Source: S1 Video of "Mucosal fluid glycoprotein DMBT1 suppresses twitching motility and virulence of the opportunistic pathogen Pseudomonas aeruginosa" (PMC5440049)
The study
The authors ask whether human tear fluid and its components affect twitching motility of the bacterium Pseudomonas aeruginosa. Twitching is a surface-associated movement that depends on extension and retraction of type IV pili.

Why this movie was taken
It is the PBS condition, without tear fluid, filmed for comparison with separate movies of the same strain on tear fluid and of a pilA mutant. Strain PAO1 was inoculated on gellan gum twitching medium that had absorbed PBS, covered with a glass coverslip and incubated for 4 h at 37°C before filming. Single panel, unlabelled bacteria, differential interference contrast (DIC), 60× oil-immersion lens, 37°C; there is no fluorescent marker, and grey levels are optical contrast only. The field was positioned so that the colony edge lay about half way across it. One frame every 10 s for 5 min (31 frames), played at 10 frames per second. Scale bar 20 µm. No clock is printed in the frames shown.

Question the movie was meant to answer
How do the bacteria at the colony edge behave over 5 min on PBS-treated medium, and does the position of the edge change?

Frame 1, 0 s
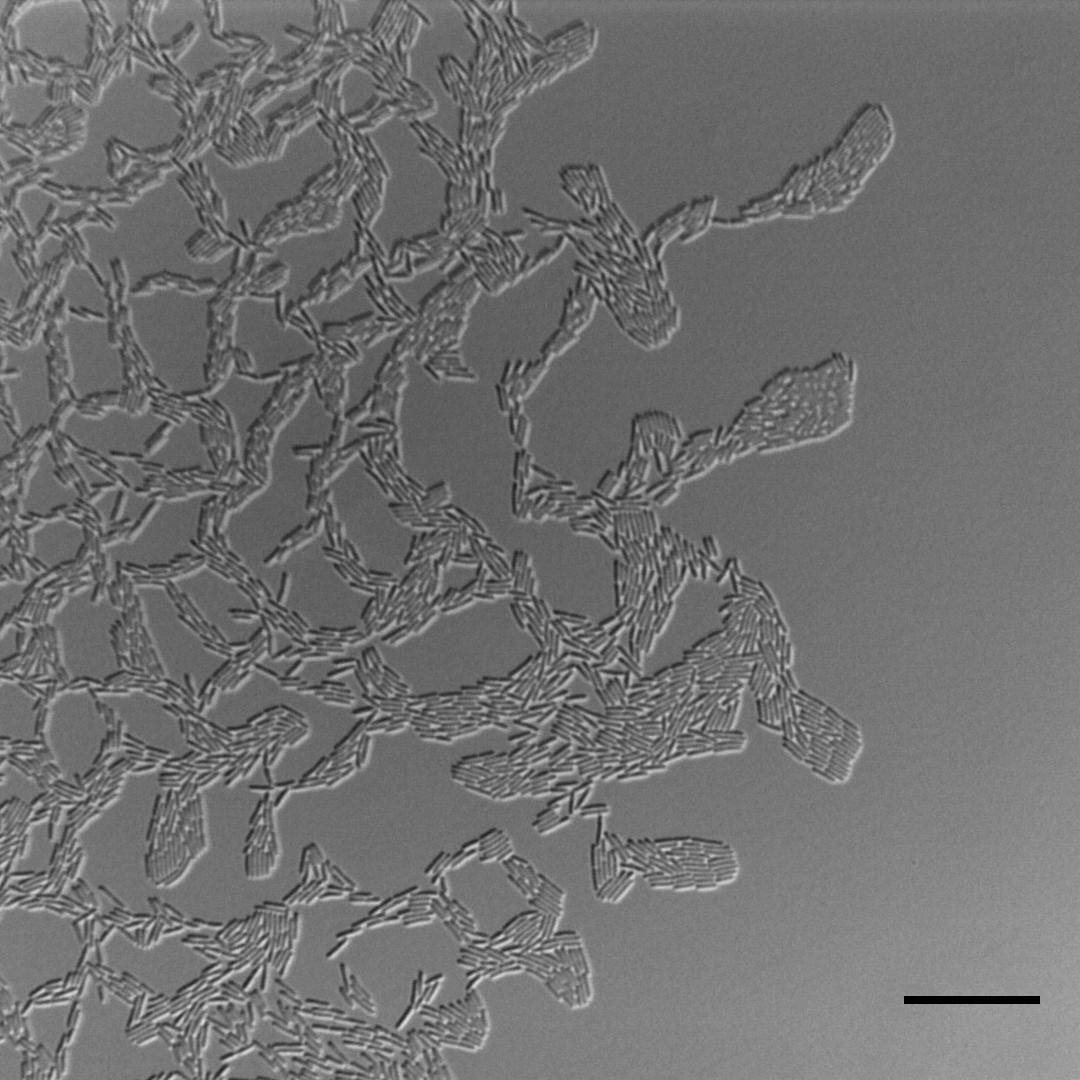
Pseudomonas aeruginosa is spreading here as a thin, expanding colony in the narrow gap between gellan gum and a coverslip, where rod-shaped cells can crawl but probably have little room to swim. In this species, type IV pili extend mainly from the cell poles, attach to the surface or to neighbouring cells, and retract to drag the cell forward; PilA is the subunit of the fibre. The pili are too thin to see in DIC, so their action has to be inferred from cell movement. This PBS film sets the tear-free baseline: does the colony edge move over 5 minutes?

After 4 h the population already has the architecture known from actively twitching colonies. At the front, tens of rods pack side by side into blunt, tongue-shaped rafts, mostly aligned with the raft's long axis, and some remain joined to the colony by necks only one or a few cells wide. Behind them, cells form a lattice of narrow trails around cell-free spaces, and almost no cell lies alone ahead of the edge. This suggests that cells advance as groups and that followers keep to existing trails, perhaps guided by furrows or secreted matrix. One frame cannot show whether the rafts are moving now, only that past spreading probably built this pattern.

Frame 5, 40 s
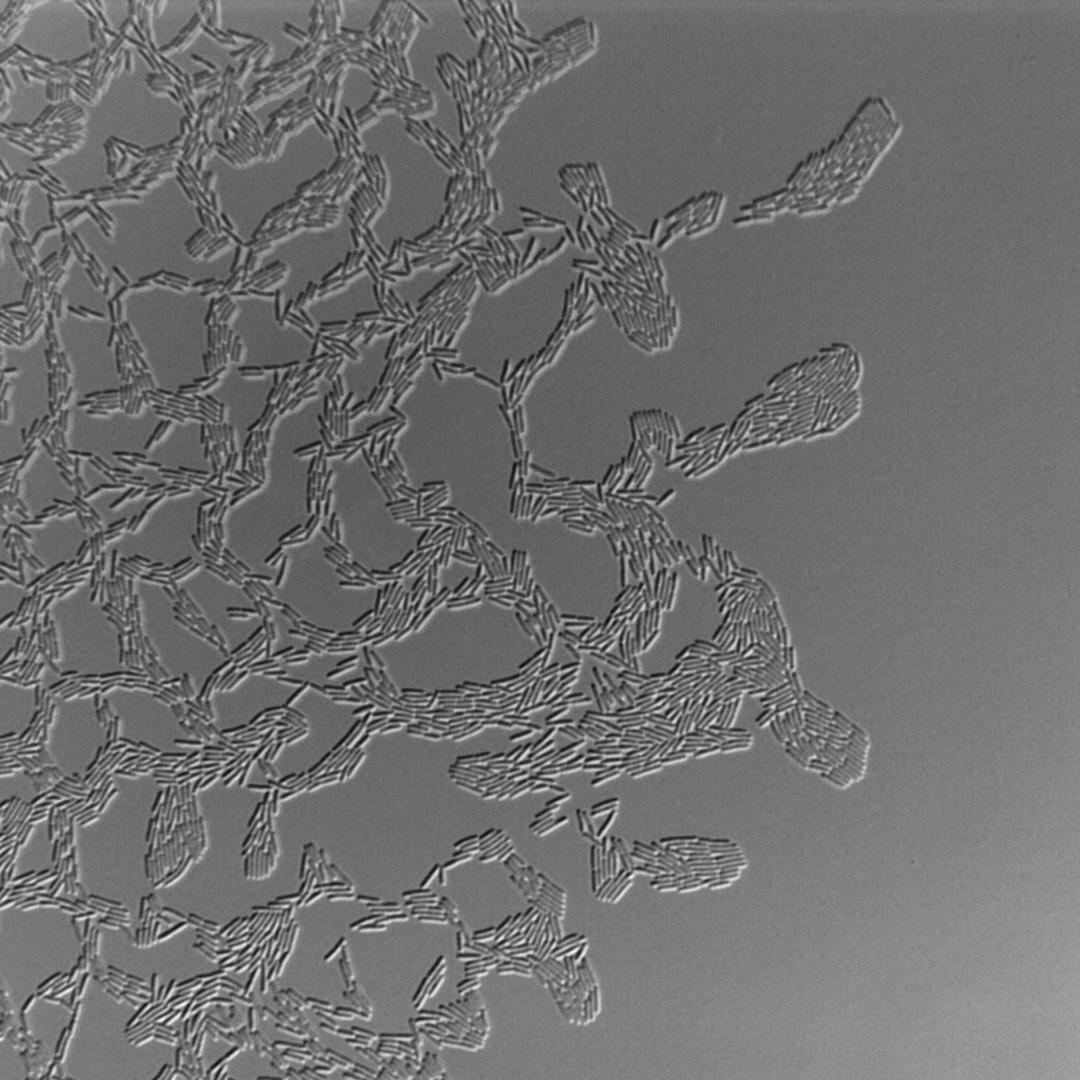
The front rafts are moving outward now, so this is active spreading. Their leading edges advance about 0.8 to 1.7 µm in 40 s, at most about half a cell length, with the large raft and the lowest raft going farthest and the uppermost least. Several blunt side rafts farther back hold still, which argues against stage drift. Growth would add only a percent or two to cell length in this time, so twitching is the likelier cause, with pili probably pulling on the surface ahead or on adjacent cells.

The uppermost front raft parts from its thin neck by about 30 s yet stays ahead as a compact group. It evidently does not need a continuous push from behind, and side-by-side contacts probably hold it together.

Behind the front, cells rearrange faster than the edge advances. A single-file chain crosses a cell-free space and joins the strand opposite by 30 s. That qualifies my earlier suggestion that followers keep to existing trails: they can also cross spaces and rewire the lattice.

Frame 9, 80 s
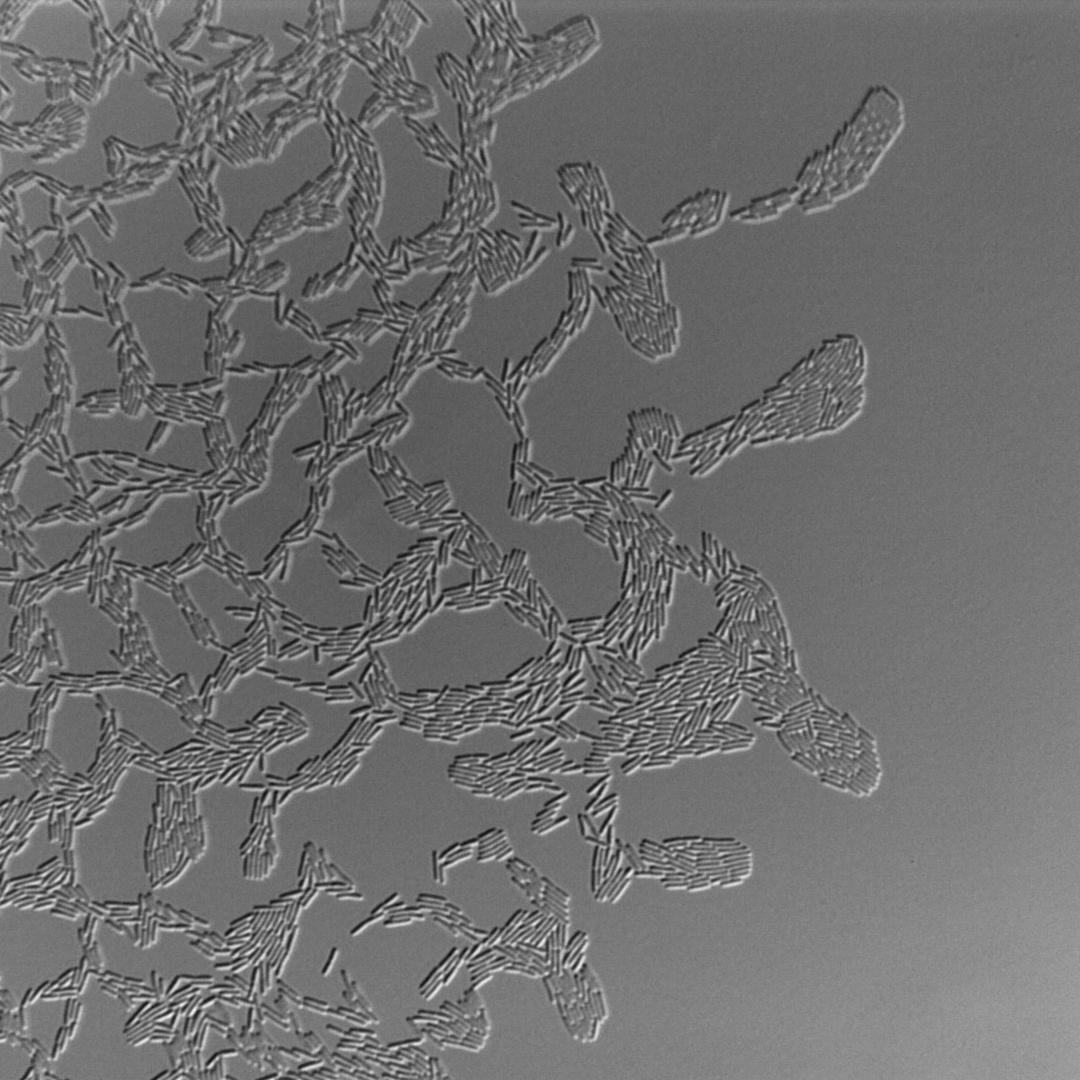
The front keeps spreading and has picked up pace, led by the raft tips: the large and the lowest rafts each gain nearly 3 µm in 40 s, most of a cell length, and the others about 1 to 2 µm. The uppermost raft moves about twice as far as before although it is detached. Its rearmost cells stay nearly in place while its tip moves on, drawing a narrow tail. Front cells probably pull hardest while the rear lags, so I would qualify my earlier note: side contacts hold the raft together, but loosely.

Behind the edge, the lattice both breaks and makes links. By 50 s a bridge in the lower lattice has parted, and its cells regroup into an arc that stays joined to the cluster behind the lowest raft. By 80 s a new file of cells links the large front group to a smaller raft below it. Pili gripping neighbouring cells could drive both changes.

One cell left alone by its neighbours mostly pivots from 60 to 80 s, with little net travel. That hints that contact aids directed movement, though it is a single cell.

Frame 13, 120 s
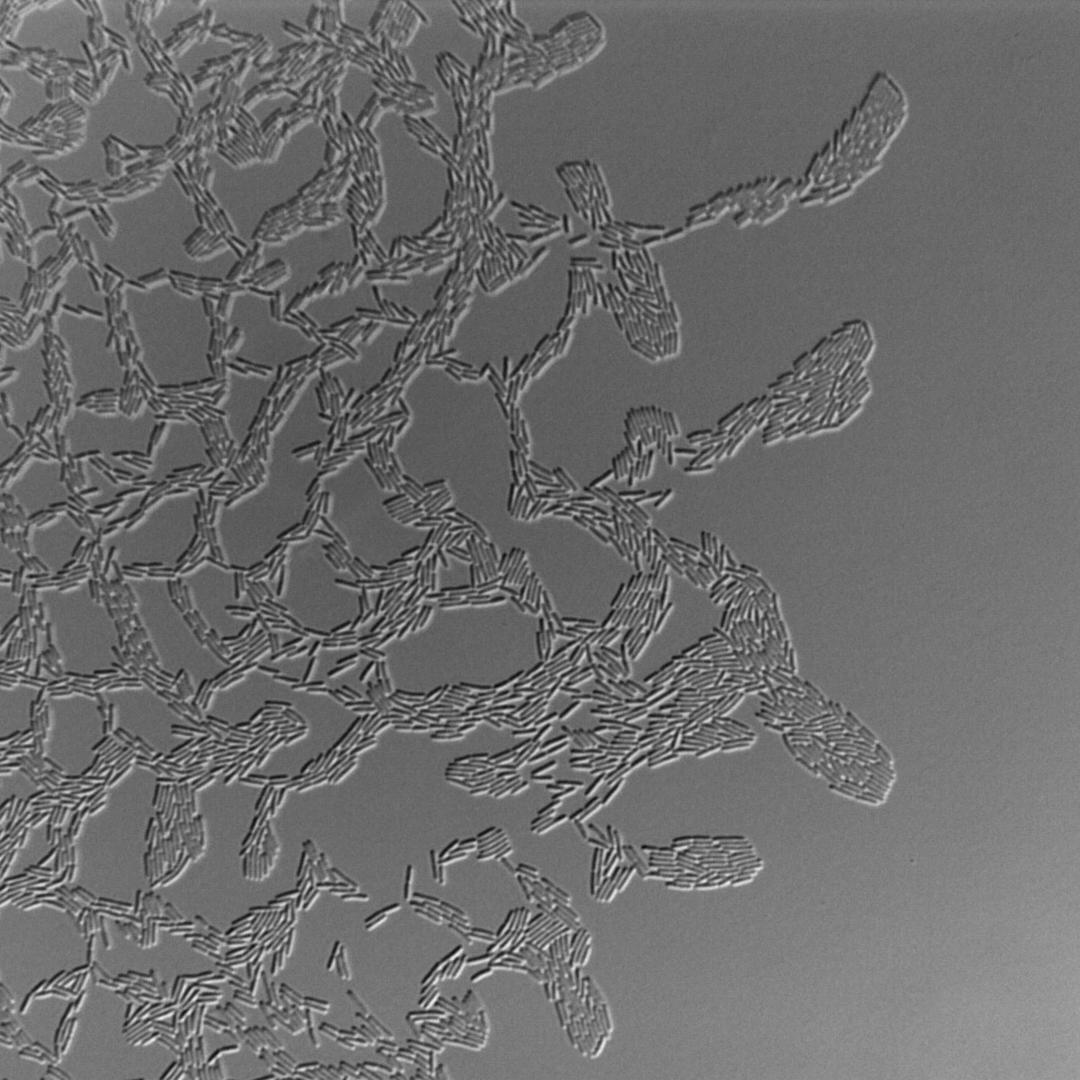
The colony keeps advancing, and its rear is now catching up in places. Active raft tips gain about 1.5 to 2.5 µm in 40 s, half a cell length or more, while the downward-pointing raft behind the uppermost one has slowed to about 0.5 µm after gaining about 2 µm in the first 80 s.

The small group trailing the uppermost raft crawls outward faster than that raft and meets its tail by about 100 s, so the detached raft gains followers again. Behind them, cells now lie end to end along the neck where they cross the downward-pointing raft's neck, which splits that raft in two. Detachment is therefore reversible here; pili gripping cells ahead or a trail of matrix could guide the followers.

Links stay short-lived elsewhere. The file formed by 80 s thins as its cells swing into line with the large group, yet the smaller raft below still advances. At another strand's end, three cells come loose; two lie side by side and one swings upright. The lone cell hardly travels, but two cells at the head of the strand below crawl up to it by 110 s, then part from that strand by 120 s. Those two stay in contact with others all the way, so my hint that directed movement goes with contact still stands.

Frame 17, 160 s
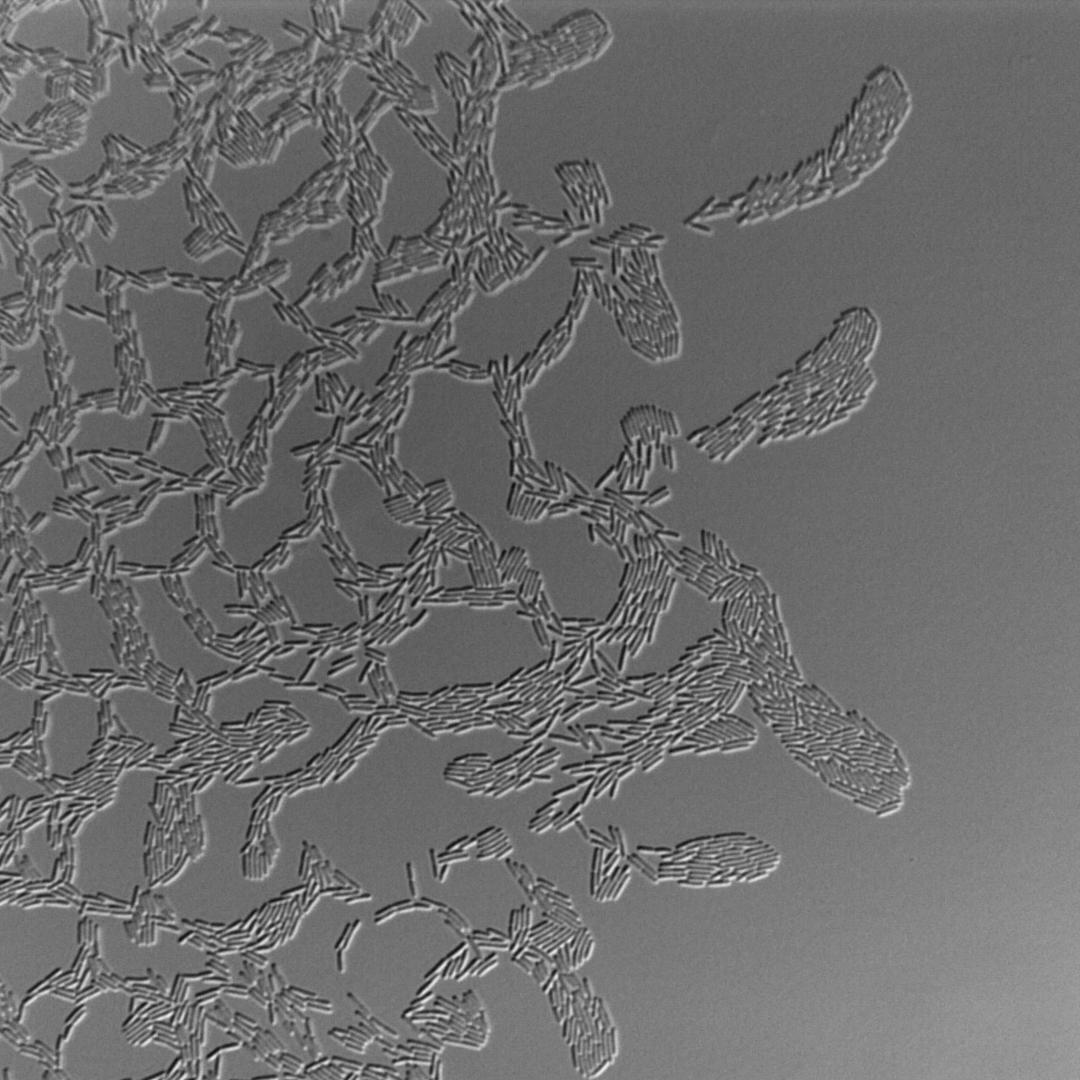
The colony keeps spreading, and its foremost rafts are now travelling as separate groups. The uppermost raft and its followers have merged into one curved band, whose rear cells lose touch with the neck of the raft behind by about 150 s, so the break has moved back behind the recruited cells. The raft below also parts narrowly from its follower cluster by 160 s. The uppermost tip advances about a third of a cell length and the second raft more than half, while the large, small and lowest rafts gain about 2.5 to 3 µm, most of a cell length; the lowest reaches the border of the field. Detached rafts that keep moving support local pulling by front cells rather than pushing from behind. The downward-pointing raft nearly stays put, perhaps because its pili pull in conflicting directions.

Farther back, cells restore contacts. A file from the colony reaches the upper piece of the split raft, and the loose cells at a strand's end line up with it as an arc only one or two cells wide. The lone cell and its two visitors slide along each other: one visitor stays alongside, and the other ends up end to end below them. Cell contacts thus bend and slip; pili or adhesive matrix could hold such small groups together.

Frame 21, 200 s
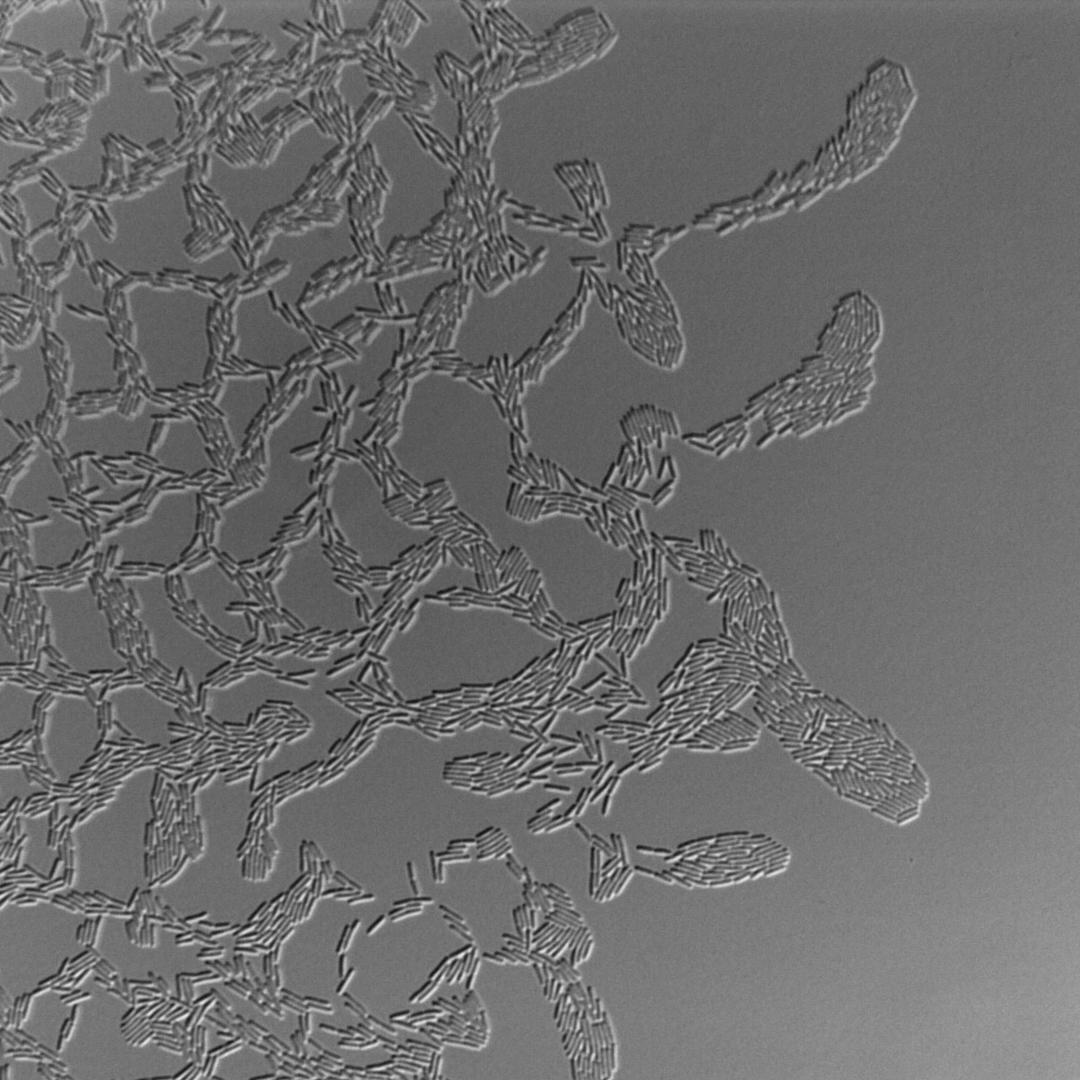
The front is still advancing, but unevenly. The large raft's tip gains about 2.8 µm, most of a cell length, and the second raft from the top about 2 µm. The uppermost gains only about 1.1 µm, roughly a third of a cell, so each raft probably sets its own pace by the net pull of its pili. The downward-pointing raft, nearly still for the last 80 s, moves again and gains about 1.3 µm, as much as the uppermost, so it was not permanently stalled.

The uppermost raft's separation was brief. By 190 s, cells from the neck above the downward-pointing raft bridge the gap to its tail, and by 200 s a break opens behind them. The colony may be handing cells forward in batches. The raft below stretches instead, its tail lagging as a thin strand that swings back almost to the cluster it had just left.

Behind the front, a file in the lower lattice parts by about 180 to 190 s, leaving a short wedge of cells, and the arc at the strand's end breaks up by 200 s. Near the once-lone cell, the file lengthens toward the strand below. Thin links, with few contacts per cell, are probably the easiest to pull apart.

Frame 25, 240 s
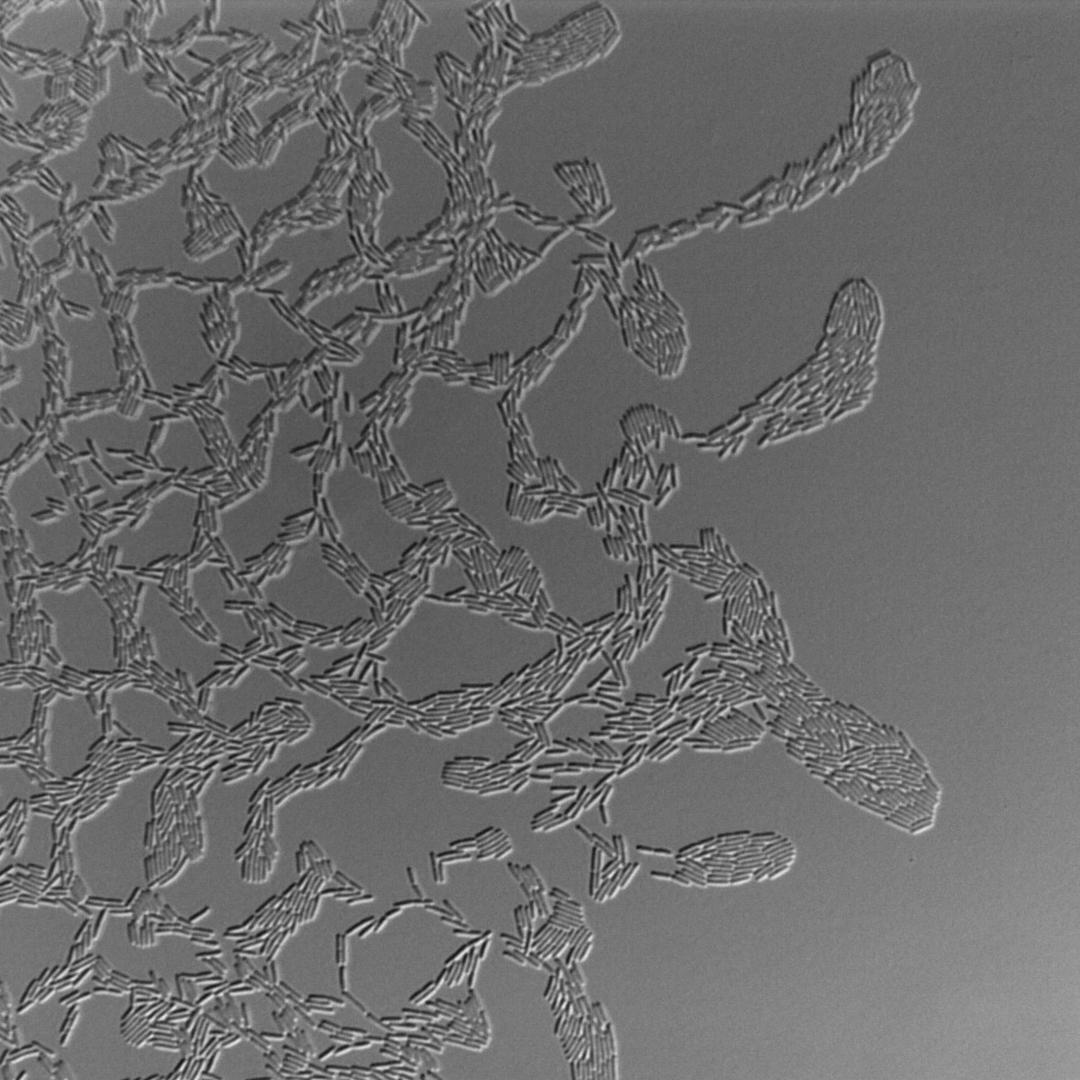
The front is still spreading, now with the uppermost raft rejoined to the colony. Cells from the neck above the downward-pointing raft line up end to end in the raft's tail, closing the earlier break by about 220 s, and by 240 s files from the colony reach their base. Supply to this raft therefore looks more like a stream with brief breaks than the separate batches I proposed. Followers probably pull on the cells ahead through pili, or follow matrix left on the trail. Its tip gains only about a third of a cell length, while the large raft gains about 2.7 µm, most of a cell length, and the second nearly 2 µm, so reconnection has brought no obvious boost yet. The smaller raft below the large one does the reverse: its last rear file leaves its cluster by about 210 s, and its tip then slows.

The lattice keeps trading links. The single-file arc I called broken has re-formed and touches the wedge of cells beside it, while the short chain joining a small raft to the cluster below parts by 240 s. Farther back, a loose file crosses a gap and joins the next strand. Breaks in thin links are thus often temporary.

